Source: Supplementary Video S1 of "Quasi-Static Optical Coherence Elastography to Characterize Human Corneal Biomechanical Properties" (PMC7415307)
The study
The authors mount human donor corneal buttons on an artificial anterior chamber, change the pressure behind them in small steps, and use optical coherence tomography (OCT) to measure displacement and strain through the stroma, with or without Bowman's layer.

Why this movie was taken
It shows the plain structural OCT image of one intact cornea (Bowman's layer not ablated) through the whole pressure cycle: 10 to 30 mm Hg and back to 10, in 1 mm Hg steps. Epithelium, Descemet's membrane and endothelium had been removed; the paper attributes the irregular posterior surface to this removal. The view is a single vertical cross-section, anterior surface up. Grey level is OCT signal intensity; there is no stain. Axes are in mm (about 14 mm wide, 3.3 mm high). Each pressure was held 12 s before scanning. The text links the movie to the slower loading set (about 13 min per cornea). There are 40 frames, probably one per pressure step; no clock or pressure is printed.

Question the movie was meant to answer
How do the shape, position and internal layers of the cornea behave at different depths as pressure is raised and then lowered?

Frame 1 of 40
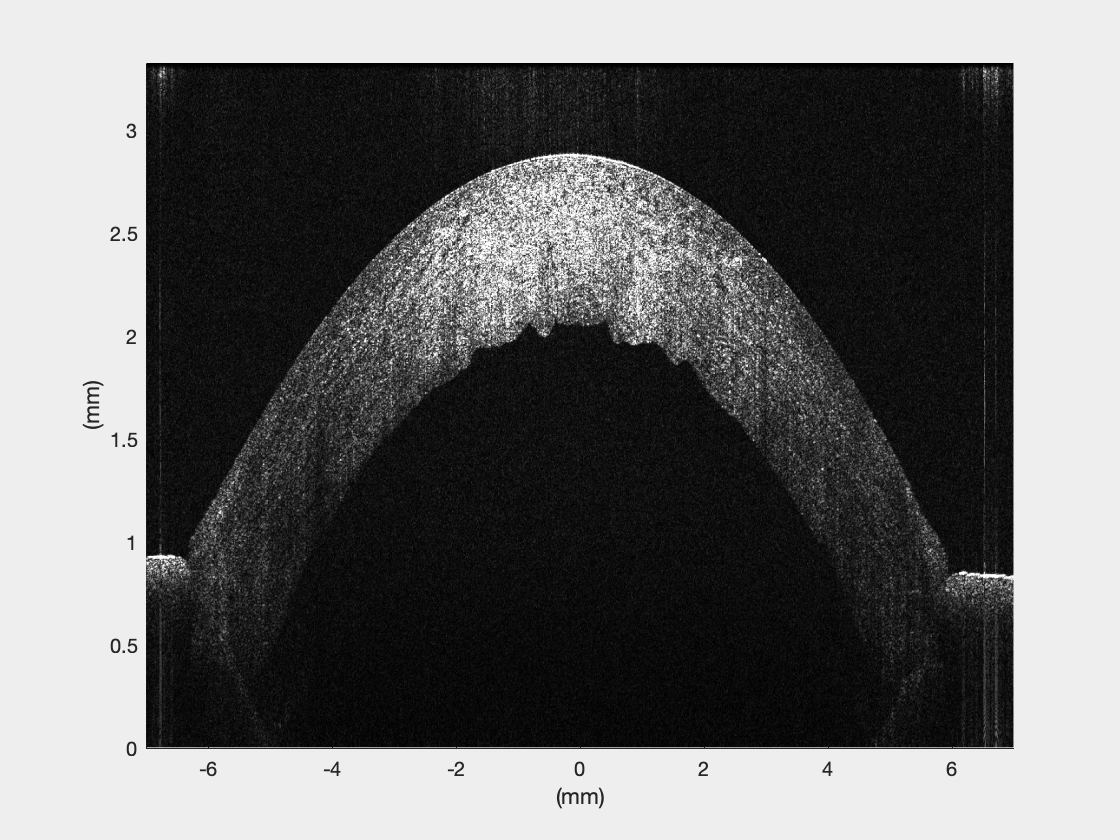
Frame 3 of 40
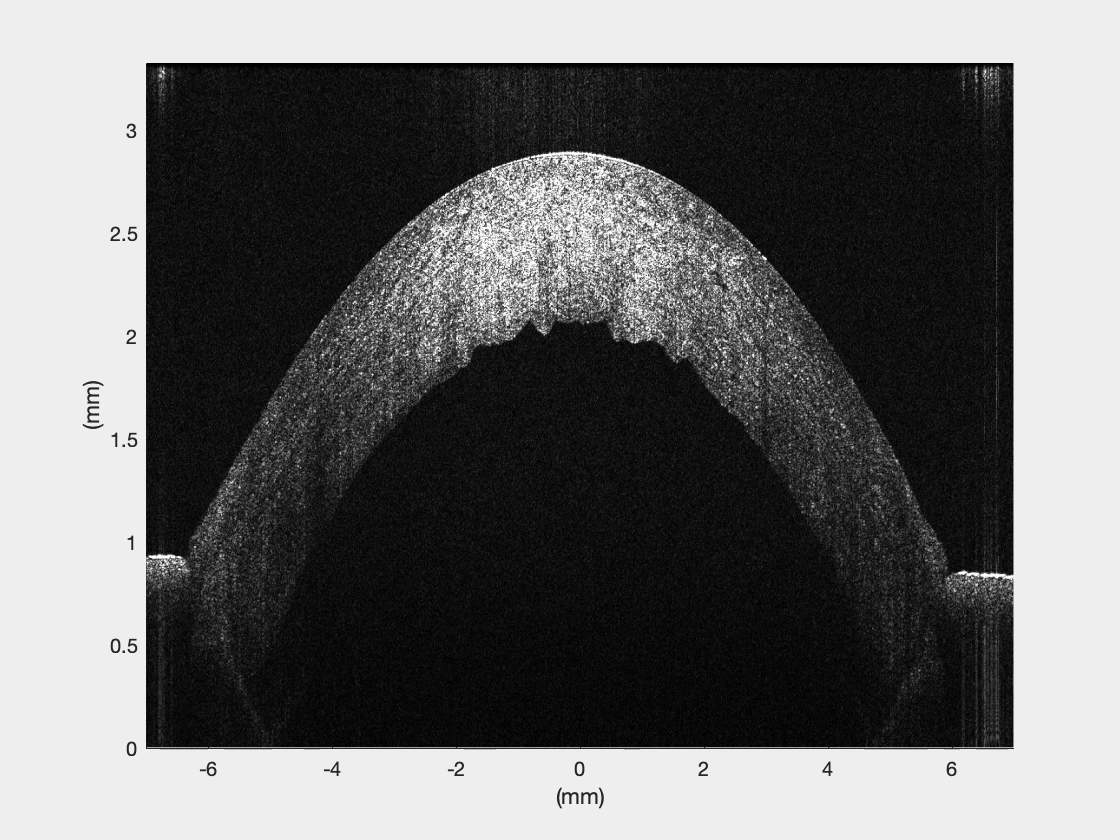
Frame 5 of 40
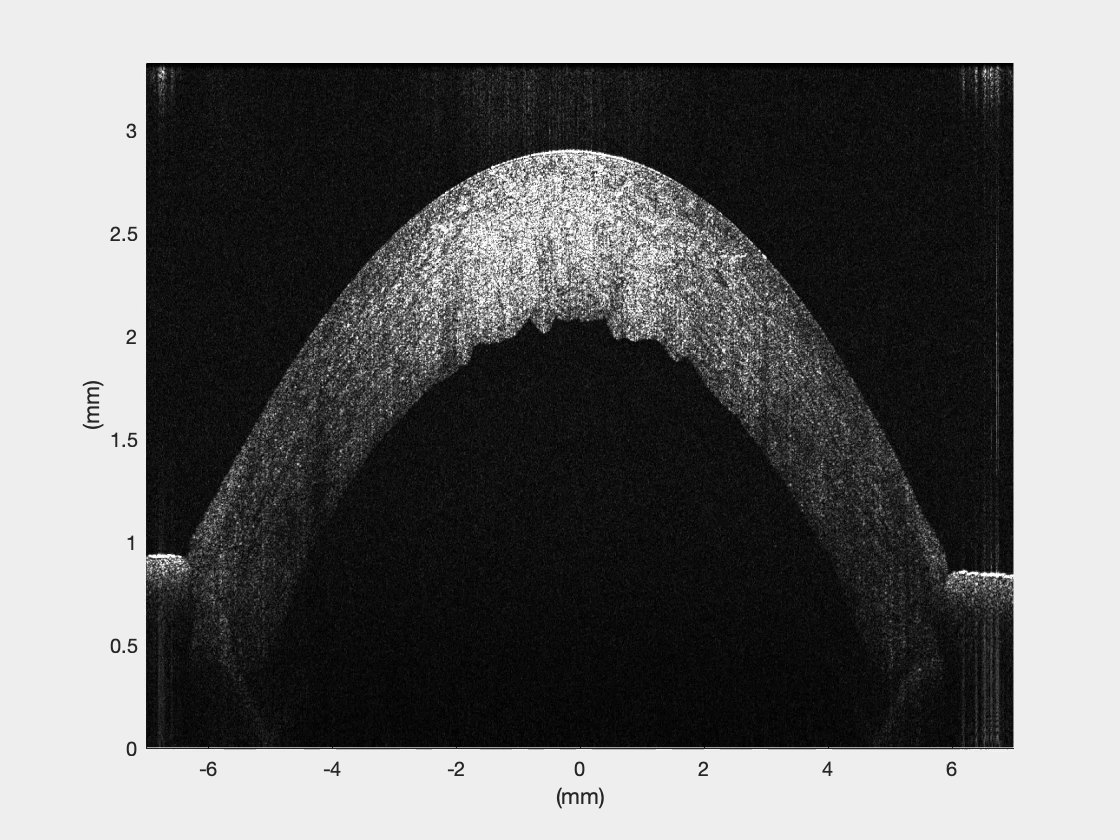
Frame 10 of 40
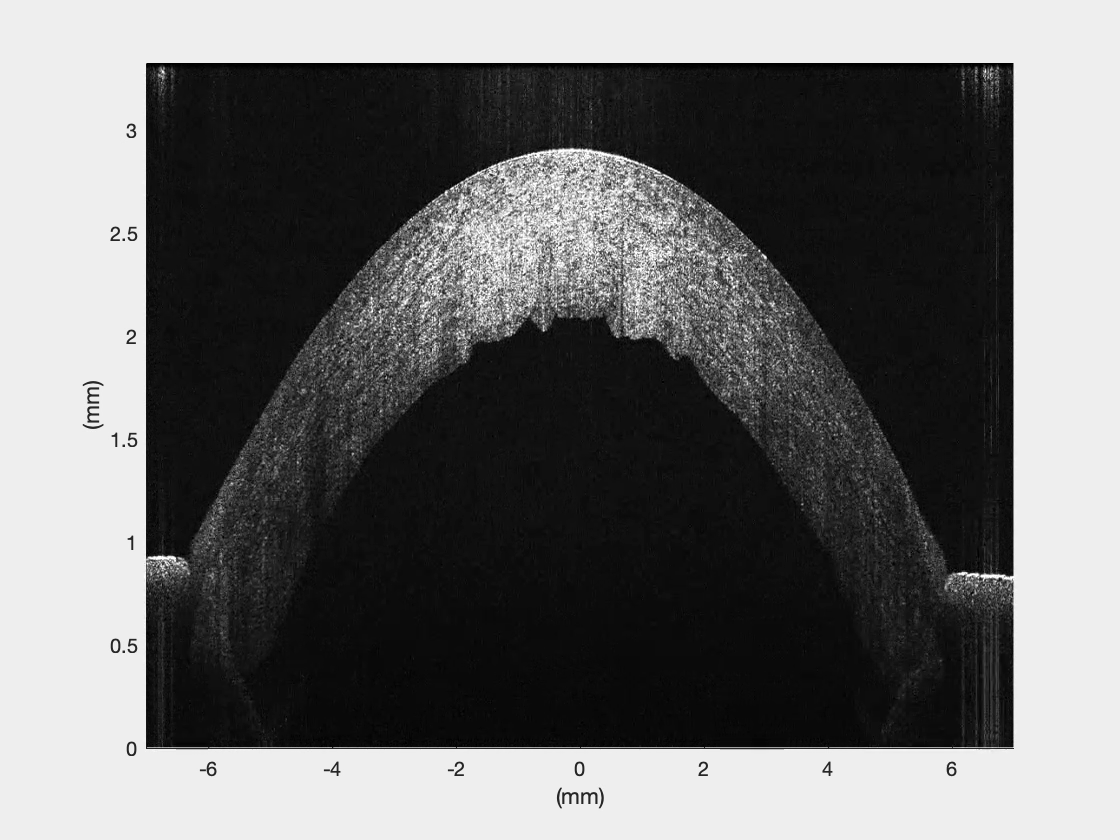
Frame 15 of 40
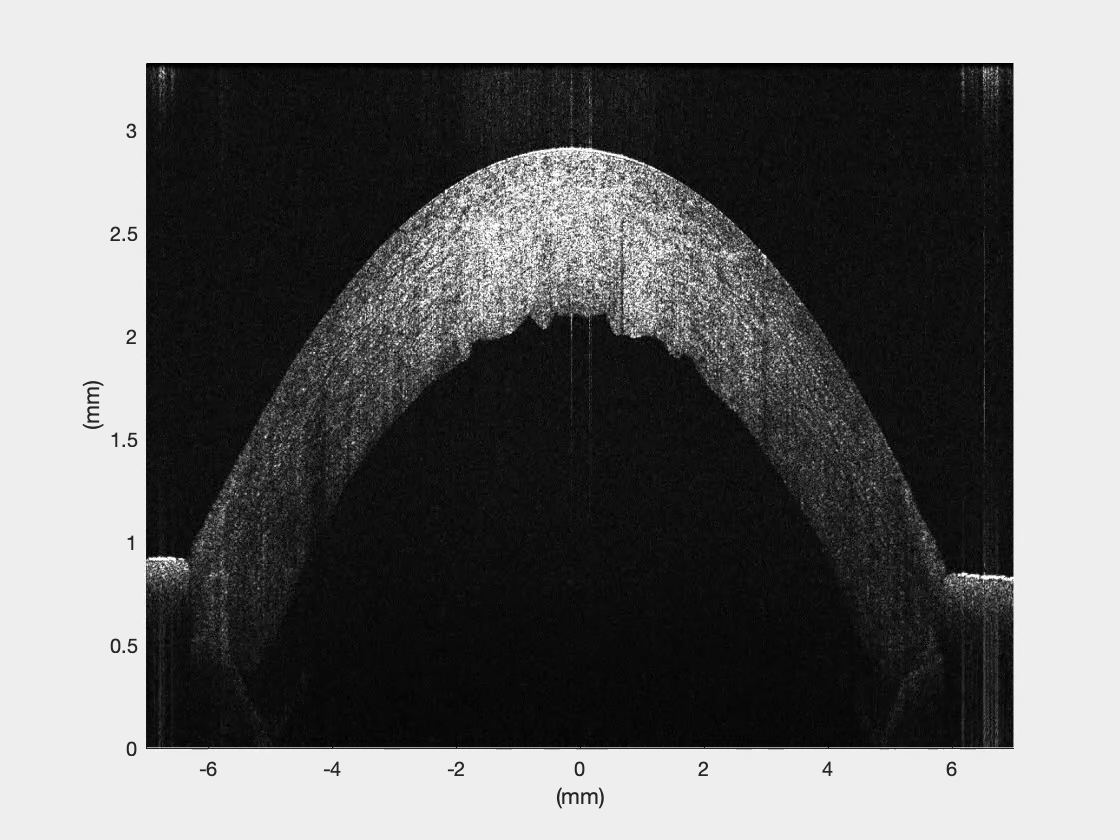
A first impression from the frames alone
The stroma thins more than its in-plane stretch can explain, implying net volume loss. On the plotted axes the dome rises about 2 mm over a half-width of about 6 mm. A spherical-cap estimate for a 49 µm bulge gives only about 0.5% area increase, so an incompressible sheet should thin by about 0.5%. The notes measure about 2% thinning at peak, and this persists although about two thirds of the bulge is lost. Inference: the stroma loses fluid overall, or its optical path changes with hydration. The paper's axial strain may therefore be partly poroelastic and not purely elastic. Non-uniform stretch at the centre and the depth-axis calibration limit this estimate.

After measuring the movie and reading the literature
A drying, swelling cornea thins during pressure testing
In one donor cornea that was inflated and then deflated, the tissue kept thinning even as pressure fell, because its front half shrank more than its back half thickened; movement and some loss of water is the likeliest cause, but this movie cannot test it.

What this movie cannot do comes first. It shows one cornea, with no hold at fixed pressure and no weighing, and its posterior edge is too unstable for a whole-section area. Lateral strain failed or was offset in synthetic controls. Net volume loss is therefore inferred.

What is seen is clear. The central stroma thins by about 1.0-1.2% at peak pressure and about 1.8-1.9% by the end, not 2% at peak as first reported. All four posterior landmarks thin, and go on thinning while pressure falls, although by unequal amounts (10-18 µm). A time-plus-pressure fit assigns only about 0.35% to pressure itself.

The first reader's geometry needs correcting. The depth axis is probably in tissue units, because a corneal index restores the published radius. The bulge then predicts about 0.8% stretch at peak, so ordinary elasticity could nearly explain the thinning there. It does not at the end: about 0.3% is predicted and 1.9% is seen.

Depth explains more. The front half loses about 52 µm and the back half gains about 36 µm. The front compresses in 13 of 13 columns and the back expands in 11 of 13. Tracking errors reached 11.5 µm in the hardest synthetic test, well below these values. The net 16 µm is what remains.

Drying in front and fluid uptake behind fits best, but the rate does not suit steady drying: little thinning in frames 1-6, fast in 7-15, nearly none in 15-21. The holder also shifts in the fast interval, and the left thins more than the right, so tilt or section drift may add to it. Arc length, taken at face value, would also argue against volume loss.

The source paper already reports opposed strains that continue after unloading (Figs. 3B, 4, 5B) and raises osmotic gradients, air exposure and dehydration. It gives no thickness or volume balance. All six figures and the one supplement document were checked.

The nearest paper, PMC7004960, reports the same biphasic, non-reversing strain in pig eyes; PMC5794035 treats volume change and swelling during inflation, and PMC11258322 shows anterior deswelling with posterior swelling. What is new is only the measured net thinning in this human cornea. Holding the same preparation at 10 mm Hg for 13 minutes, in air and under a humid cap, would test the cause.

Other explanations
1. Incompressible elastic stretch.
For: at peak the corrected prediction (about 0.8%) is close to the 1.0-1.2% seen, and about 0.35% follows pressure. So at peak the volume-loss argument does not stand alone.
Against: at the end about 0.3% predicted, 1.9% seen; it cannot thicken the back half.
About 10% as main cause of the end state.

2. Viscoelastic creep or lamellar slip.
For: incomplete apex recovery; one lateral method leaves +0.25% at the end.
Against: posterior teeth end 0.23% closer; thinning goes on as load is removed.
About 10%.

3. Section drift, tilt, or loss of a surface film.
For: left-right asymmetry, landmark spread of 10-18 µm, uneven rate, and holder shift of up to 9 µm in frames 7-14, the same interval as the fast thinning.
Against: posterior profile correlation is about 0.92 or higher in the sampled frames; compression is spread through the front half.
About 10% as main cause; likely a contributor.

4. Refractive index change.
Water loss raises the index and would slightly hide optical thinning, not create it (established physics; not measured).
Under 5%.

5. Pressure-driven poroelastic consolidation (a route within the water-movement reading).
For: faster during loading.
Against: no reversal. Inseparable from drying without a hold at fixed pressure.

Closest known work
NEAREST: PMC7004960 (opened), same lead author, porcine globes. Same: front-negative, back-positive strain continuing after pressure release, with osmotic swelling raised. Differs: intact globes with epithelium, and the swelling contribution is estimated as too small; no net-loss argument.

PMC5794035 (opened). 3D strain and volume ratio in porcine inflation; swelling overrides inflation, local volume loss or gain read as fluid redistribution. Differs: immersed, porcine, mean volume ratio near 1.

PMC11258322 (opened). Anterior deswelling with posterior swelling. Differs: caused by dextran medium, porcine, no pressure ramp.

PMC5745104 (opened). Human donor corneas, one stripped of endothelium; OCT of de-swelling. Differs: immersed, no inflation.

PMC4232387 (opened). Human globes thin 11-20% in inflation tests, partly attributed to deswelling.

PMC6474860 (opened). Porcine corneas, same chamber type, thin 14% from 0 to 60 mm Hg; hydration effects noted.

PMC7997020 (opened). Porcine thickness changes with time at constant pressure.

LEFT AS NEW: only the size of the net thinning (about 1.9%) and its continuation through unloading in this one human cornea, as the remainder of two larger opposed changes.

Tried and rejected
- Whole-section area: unstable posterior edge, -1.5 to +8%. This was the reader's own proposed test and it could not be done.
- Frame-to-frame lateral strain: synthetic stretch not recovered. Its real result (+0.48% at peak) would favour elastic stretch at peak, so it is reported, not used.
- Forward-backward lateral tracking: offset about -0.3%, gain about two-thirds. Correcting for the offset would raise the real strain to about +0.5% linear at peak and about +0.2% at end, again allowing elastic thinning at peak.
- Arc length at fixed chord, air-scaled: +0.86% near peak and +0.73% at end. Taken as stretch, this would go against volume loss; I discount it because the peripheral surface itself sinks 42-64 µm, but that is inference.
- Incremental tracking of the surface patch: drifts about 22 µm from the direct edge.
- Brightness: centre 107 to about 101-104, background flat; both edge methods agree, so not the cause.

